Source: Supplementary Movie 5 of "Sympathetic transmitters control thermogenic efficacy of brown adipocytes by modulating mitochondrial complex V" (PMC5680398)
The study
The authors culture primary brown adipocytes from the interscapular brown fat of 3- to 4-week-old male C57BL/6J mice and use live imaging to test how the sympathetic transmitters norepinephrine and ATP affect heat production, mitochondria and calcium.

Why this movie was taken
It is part of the tests of what extracellular ATP alone does to the cells. Cells on coverslips, 3-8 days in culture, are loaded with the ratiometric calcium dye Fura2-AM and kept in Tyrode's solution; 10 µM ATP is added to the bath. One panel, two merged channels: green is emission excited at 340 nm, red is emission excited at 380 nm. The 340/380 ratio reports relative cytoplasmic calcium, so greener means higher and redder means lower (colour bar, High to Low). The printed clock runs from -5.0 to 24.0 min over 30 frames, about 1 min per frame; 0 is presumably when ATP is added, and an "ATP" label is printed in the last frame. Scale bar 20 µm.

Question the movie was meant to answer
Does cytoplasmic calcium change in brown adipocytes after ATP is added and, if so, when, in which cells and for how long?

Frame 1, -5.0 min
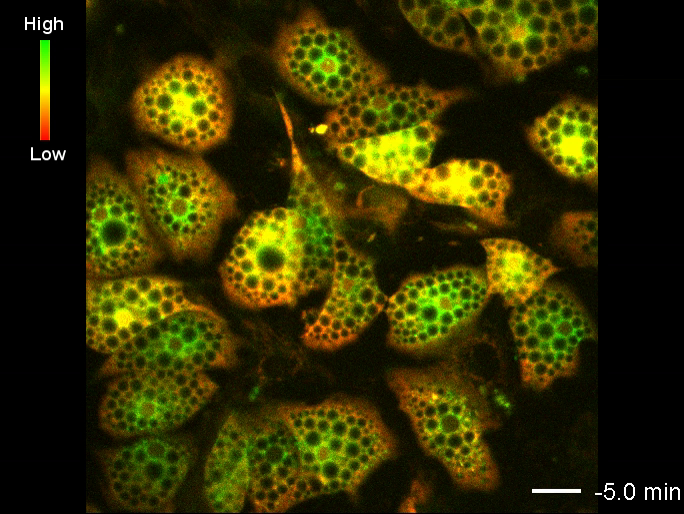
These are brown adipocytes, heat-producing fat cells, five minutes before ATP. Each stores triglyceride in many small droplets, which exclude Fura2 and appear as dark holes, so the dye outlines the thin cytoplasm between them. Mitochondria, unlabelled here, fill much of that cytoplasm in brown fat. In the animal, sympathetic nerves release norepinephrine, which drives lipolysis and UCP1-dependent heat through β-adrenergic receptors and cAMP, and can release ATP alongside it. In brown adipocytes and other cells, ATP can raise calcium through P2Y receptors, which release ER stores via IP3, or through P2X channels, which admit it from outside. The experiment asks whether ATP alone does so here.

The cells look unstimulated, with low to intermediate ratios, but one frame cannot show that calcium is steady. Most are well-spread and droplet-packed; a tapered cell with a long process may be less mature. Many have a higher ratio around the nucleus than at the rim or in the nucleus itself. A standing cytosolic gradient is unlikely, because calcium equilibrates quickly; dye trapped in organelles or mitochondrial NAD(P)H autofluorescence at 340 nm probably contributes. The brightest cells probably hold more dye or are thicker, so each cell's own change in ratio will be the meaningful test.

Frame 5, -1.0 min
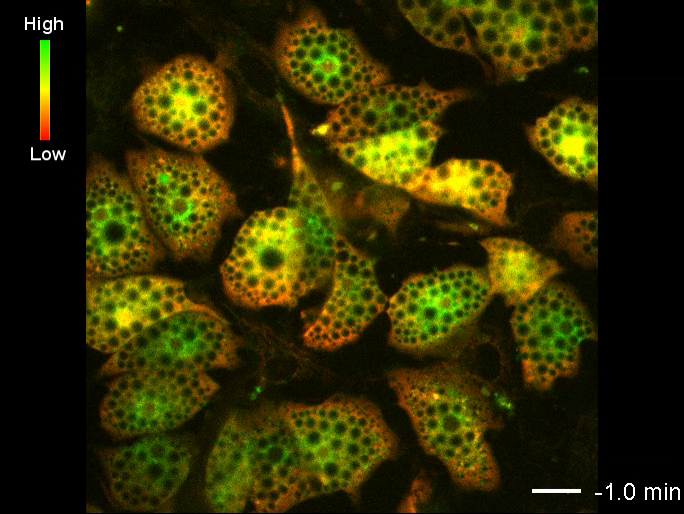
The brown adipocytes hold a resting calcium level through the four minutes before ATP. No cell shows a clear ratio rise that stands out from its neighbours, and no wave passes between touching cells, so there is no sign of spontaneous calcium signalling on this time scale. Sampling once a minute could still miss spikes lasting seconds. At rest, Ca²⁺ pumps in the ER and plasma membrane normally balance leak into the cytosol.

The higher perinuclear ratio persists in the same cells, which argues against a passing local calcium release and fits the earlier suggestion of trapped dye or autofluorescence. Differences between cells persist too, so each cell supplies its own baseline. Droplets and cell outlines also stay essentially unchanged, giving no sign of contraction or gross damage. Several bright cells dim and blur slightly in both channels, probably through bleaching or focus drift, so a small, gradual colour shift later should not be read as calcium.

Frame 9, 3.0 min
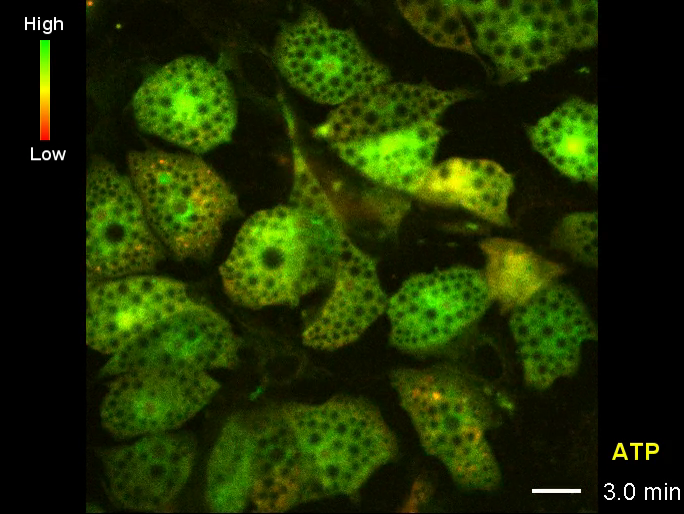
ATP raises cytoplasmic calcium in every brown adipocyte that can be followed. They still look resting as ATP goes on at 0 min; by 1 min all have a higher ratio, even unconnected cells, as expected if each senses the bath ATP directly. The rise peaks at 2 min in all of them at this sampling rate, typically near twice baseline, and by 3 min is already falling everywhere. This abrupt rise is unlike the earlier slow dimming.

The relative rise is larger in the rims: about fourfold in the isolated round cell, against about 2.5-fold around its nucleus. That supports the view that part of the perinuclear signal did not report free cytosolic calcium.

Size varies more than timing. The small, droplet-poor cell reaches only about 1.5 times baseline, the isolated round cell about three times. P2Y-driven store release through IP3 probably starts the response, with store-operated entry a likely sustainer; P2X influx may also contribute, since in a brown adipocyte line ATP evoked fast and slow signals attributed to P2X and P2Y receptors (PMC13548067). Droplets keep their arrangement, so no lipid loss is evident.

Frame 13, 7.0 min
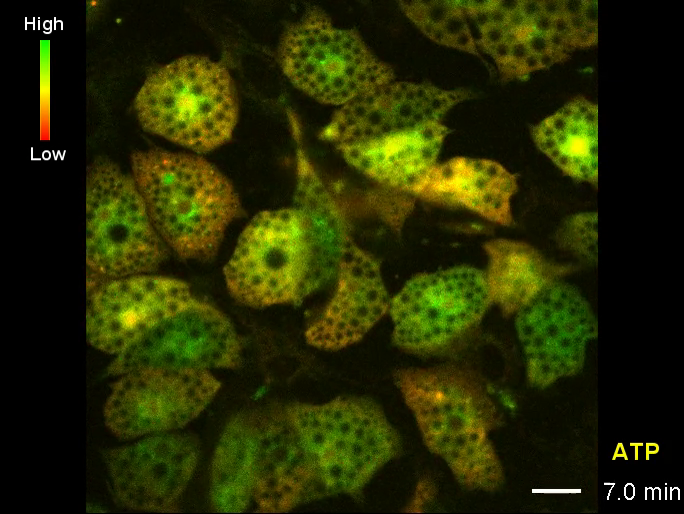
The brown adipocytes are bringing cytoplasmic calcium back down. Most have lost half of their rise by 4–5 min, and the typical ratio is now only about a fifth above baseline. The fall, although slower than the rise, is therefore well advanced in the isolated round cell, the crescent-shaped cell and the tapered cell's process. As the rims fall, the perinuclear-to-rim contrast returns, again suggesting that the perinuclear signal is partly not free cytosolic calcium.

Removal is evidently overtaking supply. Calcium pumps in the ER and plasma membrane, helped by mitochondria, probably clear the ion while receptor desensitization or ATP breakdown by surface ectonucleotidases weakens the stimulus; the ATP label marks the addition and does not show how much intact ATP remains.

Recovery is uneven. The droplet-packed cell that touches the droplet-poor cell stays near 1.9 times its baseline, and a small cell cut by the edge of the field near twice, while neighbours have largely recovered. Duration thus seems set by each cell, perhaps through differing receptors or calcium entry. Such neighbour differences argue against uniform bleaching. Droplets stay in place but look smaller and softer, probably from defocus.

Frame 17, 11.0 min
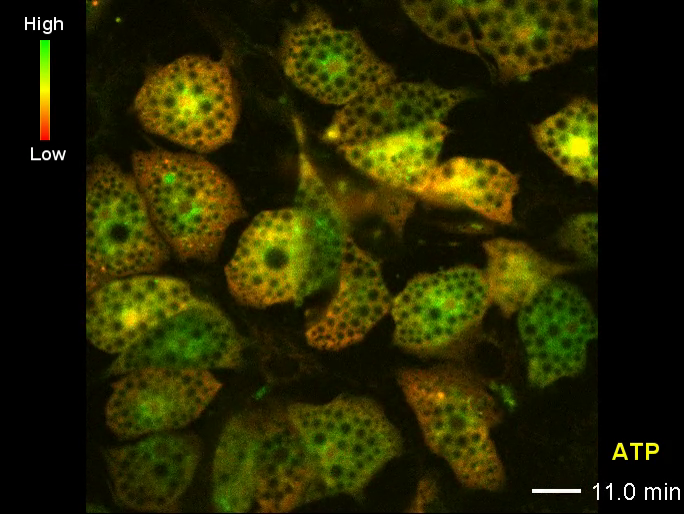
Most brown adipocytes are completing their recovery, with cytoplasmic calcium back at about its starting level by 11 min, and no cell starts a clear second rise or oscillation. The round cell beside the tapered cell, whose ratio has been falling since its 2-min peak, comes to within about 6% of baseline, as does the isolated round cell; the crescent-shaped cell is already there. The bottom group falls clearly too, its broad cell from about 1.4 to 1.2 times baseline. A decline that slows as it nears the starting level fits pumps clearing calcium toward rest. Falling agonist or receptor desensitization could each explain the weaker supply.

The droplet-packed cell touching the droplet-poor cell stays near 1.6 times its own baseline, and the small edge cell near twice. A constant autofluorescence would already be in those baselines, so prolonged calcium elevation, perhaps through continuing entry, is the better reading. The tapered cell's process tip meanwhile draws back toward its body by roughly 4 µm, beyond the general drift; whether ATP causes this cannot be told. Droplets show no evident loss.

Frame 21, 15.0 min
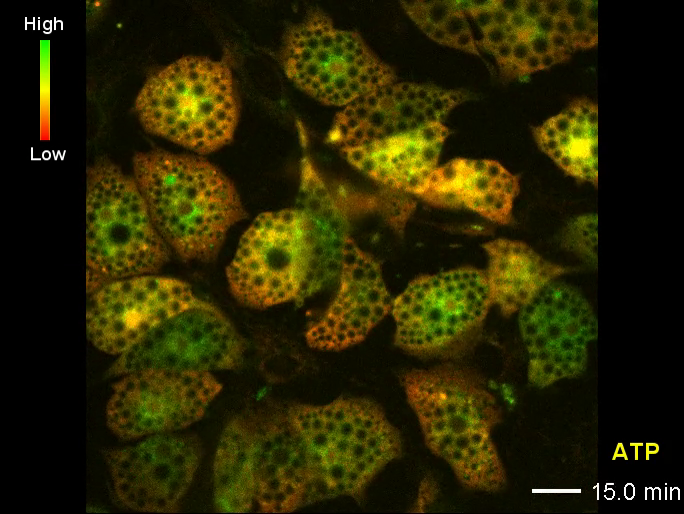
Most of the brown adipocytes have finished the calcium response, and their ratio now slips slightly below its pre-ATP level, to about nine-tenths of baseline. The broad cell in the bottom group and the round cell beside the tapered cell reach or approach their starting values, while the crescent-shaped cell passes below its own. The fall below baseline could mean that pumps are holding calcium lower than before, or that dye photodamage or fading autofluorescence removes 340-nm signal, so it should not be read as lingering calcium. No cell begins a new rise or oscillation. A renewed ATP dose would help separate receptor desensitization from ATP breakdown, which this movie cannot do.

A few cells remain in the response. The droplet-packed cell touching the droplet-poor cell falls from about 1.6 to 1.3 times its baseline, a real but slow clearance seen in its rim as well as its interior, and the small edge cell stays near twice baseline. These cells may admit calcium longer or remove it more slowly. Droplets keep their arrangement, so ATP causes no visible lipid depletion by 15 min.

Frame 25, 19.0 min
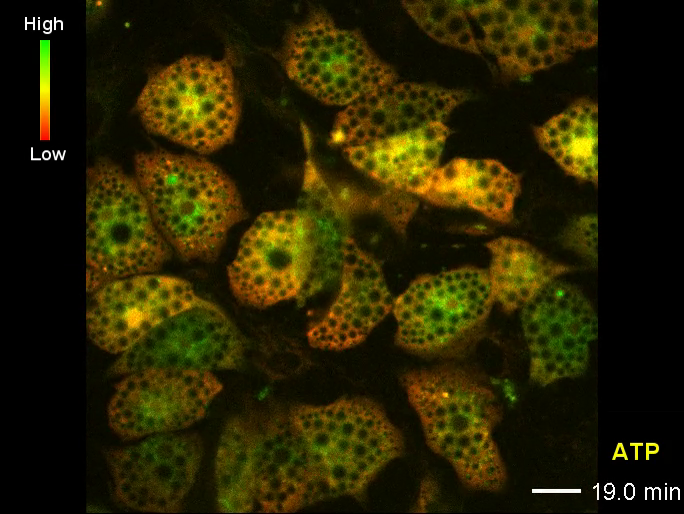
The response now persists in only a few brown adipocytes, while the rest drift a little further below their pre-ATP ratio, to about 0.86 of it. The round cell beside the tapered cell, the oval droplet-packed cell near the centre and the broad cell of the bottom group all take part, at rims and around nuclei. Before ATP both channels faded together and the ratio held steady; now the 340-nm signal fades while the 380-nm signal does not, so either calcium is settling below its earlier rest or the 340-nm signal is being lost for another reason. The merge cannot decide.

The droplet-packed cell touching the droplet-poor cell continues to clear calcium, from about 1.3 to 1.1 times its baseline, and the small edge cell begins to fall from its long plateau. In these cells an elevation of 15 min or more is difficult to explain by one emptying of ER stores, so continuing calcium entry is plausible; removing external calcium would test it. No cell fires again at this sampling rate. Most outlines and the droplets persist, giving no sign of gross ATP toxicity or visible lipid loss.

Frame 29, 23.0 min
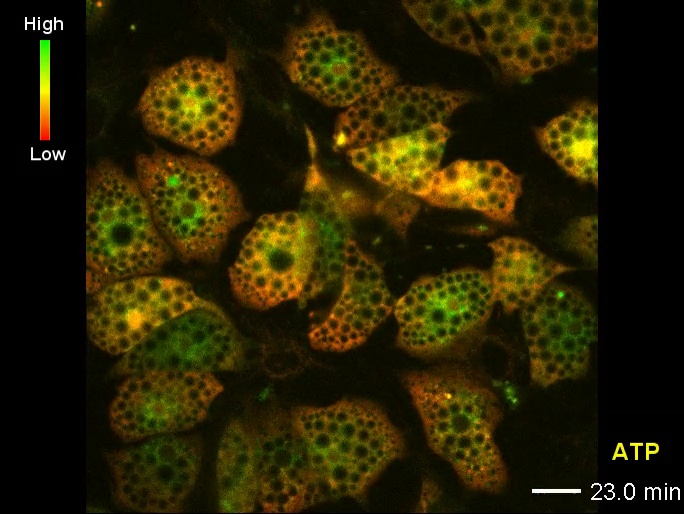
The slowest brown adipocytes finish their response as the rest change little. The droplet-packed cell touching the droplet-poor cell falls from about 1.1 to 0.85 times its baseline, in its rim and interior alike, so it has followed the others some ten minutes late. The small cell at the edge of the field also falls, from about 1.7 to 1.3 times baseline after holding near twice for much of the movie, though part of it lies outside the view. Late clearance in both argues that their persistent signal was largely calcium, since a constant autofluorescence or trapped-dye signal would not have risen with ATP and then faded.

The isolated round cell, the crescent-shaped cell and the round cell beside the tapered cell drift only slightly, at or below their pre-ATP ratio, so they show no residual elevation. No cell fires again at this sampling rate. Most cells keep their outlines, although the tapered cell's process tip has withdrawn by roughly 9 µm since 7 min. Droplets persist, so ATP's calcium signal comes without visible lipid depletion or gross damage by 23 min.

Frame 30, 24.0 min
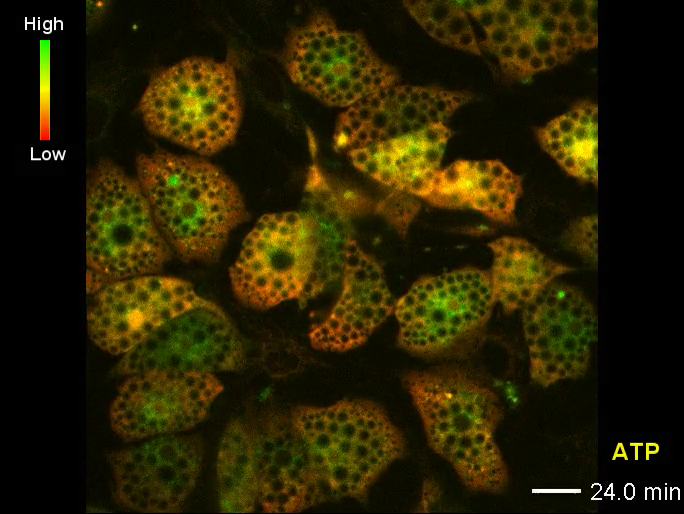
The brown adipocytes change very little through this last minute, and no cell starts a new rise. The isolated round cell, the crescent-shaped cell and the round cell beside the tapered cell keep their low-ratio rims, and the droplet-packed cell that recovered late stays below its starting ratio. Calcium entry and removal are probably balanced, at a ratio typically a fifth below baseline, which may be lower calcium or lost 340-nm signal.

Over the movie, ATP alone raises cytoplasmic calcium in every cell followed: by 1 min, peaking at 2 min, then falling to baseline by about 12–14 min in most, and by 21 min or later in the slowest. The small edge cell is still about a quarter above baseline at the end. The rise probably begins with P2Y-driven store release and may be prolonged by calcium entry, but this movie cannot separate those sources or exclude P2X channels. Droplets remain in place, so no visible lipid depletion accompanies the response. In a brown adipocyte line, ATP alone did not raise phosphorylation of hormone-sensitive lipase (PMC13548067), though heat and slower lipolysis are not measured here.

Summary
Brown adipocytes keep cytoplasmic calcium low by balancing leak and entry against pumps. From -5 to 0 min they hold this resting state, with cell-specific ratios and no visible spontaneous waves. After ATP at 0 min, every cell that can be followed has higher calcium by 1 min and peaks at 2 min, typically near twice its starting ratio. Unconnected cells respond too, as expected if each senses bath ATP directly. P2Y receptors probably release ER calcium through IP3, with store-operated entry prolonging the signal, but P2X influx may also contribute.

All cells are falling by 3 min, and most have lost half of the rise by 4–5 min and all of it by about 12–14 min. Pumps probably overtake a supply weakened by receptor desensitization or ATP breakdown. A few cells stay high much longer, one returning only at about 21 min. Most ratios then drift below their starting level, to about four-fifths by 24 min. No cell visibly fires again. Droplets and most cell outlines persist, so no gross lipid loss or damage is evident, and heat was not measured.

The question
Yes: cytoplasmic calcium rises in all the brown adipocytes followed within 1 min of ATP and peaks at 2 min. The -5 to 0 min frames give the baseline, and the 1–3 min frames show the rise, peak and start of the fall. The 7 and 11 min frames show uneven recovery, and those from 15 to 24 min show the last cells recovering. Return to baseline takes about 8 min in the briefest responders and more than 20 min in the slowest; a small cell cut by the field edge is still raised at 24 min.

The movie answers clearly that calcium rises, when, and in which cells, but only partly for how long. The merge gives no calibrated ratio, minute sampling hides fast spikes, and the late drift below baseline makes the endpoint uncertain. It also includes no vehicle addition to exclude a mechanical response.

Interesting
First, touching adipocytes recover at different rates: at 11 min the small, droplet-poor cell is back at baseline while the droplet-packed cell touching it is still near 1.6 times its own. Receptor number, ectonucleotidase activity or calcium entry could differ, and coupling may be weak. I am fairly sure of the difference, not its cause. Single-cell ratio traces with receptor or entry blockers, plus a gap-junction dye-transfer test, would help.

Second, many cells keep a higher perinuclear ratio before and after ATP, while their rims change relatively more. This could reflect organelle-trapped dye or mitochondrial NAD(P)H. The pattern is clear, its source uncertain. Imaging unloaded cells, and separate cytosolic and mitochondrial calcium sensors, would test it.

Third, most cells end below their pre-ATP ratio because the 340-nm signal keeps fading while the 380-nm signal does not, unlike the parallel fading before ATP. Calcium may settle lower, or dye photodamage or loss of autofluorescence may mimic this. The drift is clear, its meaning uncertain. A vehicle-only recording of equal length and an end calibration would decide.

Fourth, the tapered cell's process tip withdraws by roughly 9 µm between 7 and 24 min, and droplets look smaller and softer until about 7 min, then recover. The withdrawal exceeds the general drift, but one process cannot show that ATP caused it; the droplet change is probably focus. Z-stacks with membrane and lipid dyes, during ATP and vehicle additions, would tell.

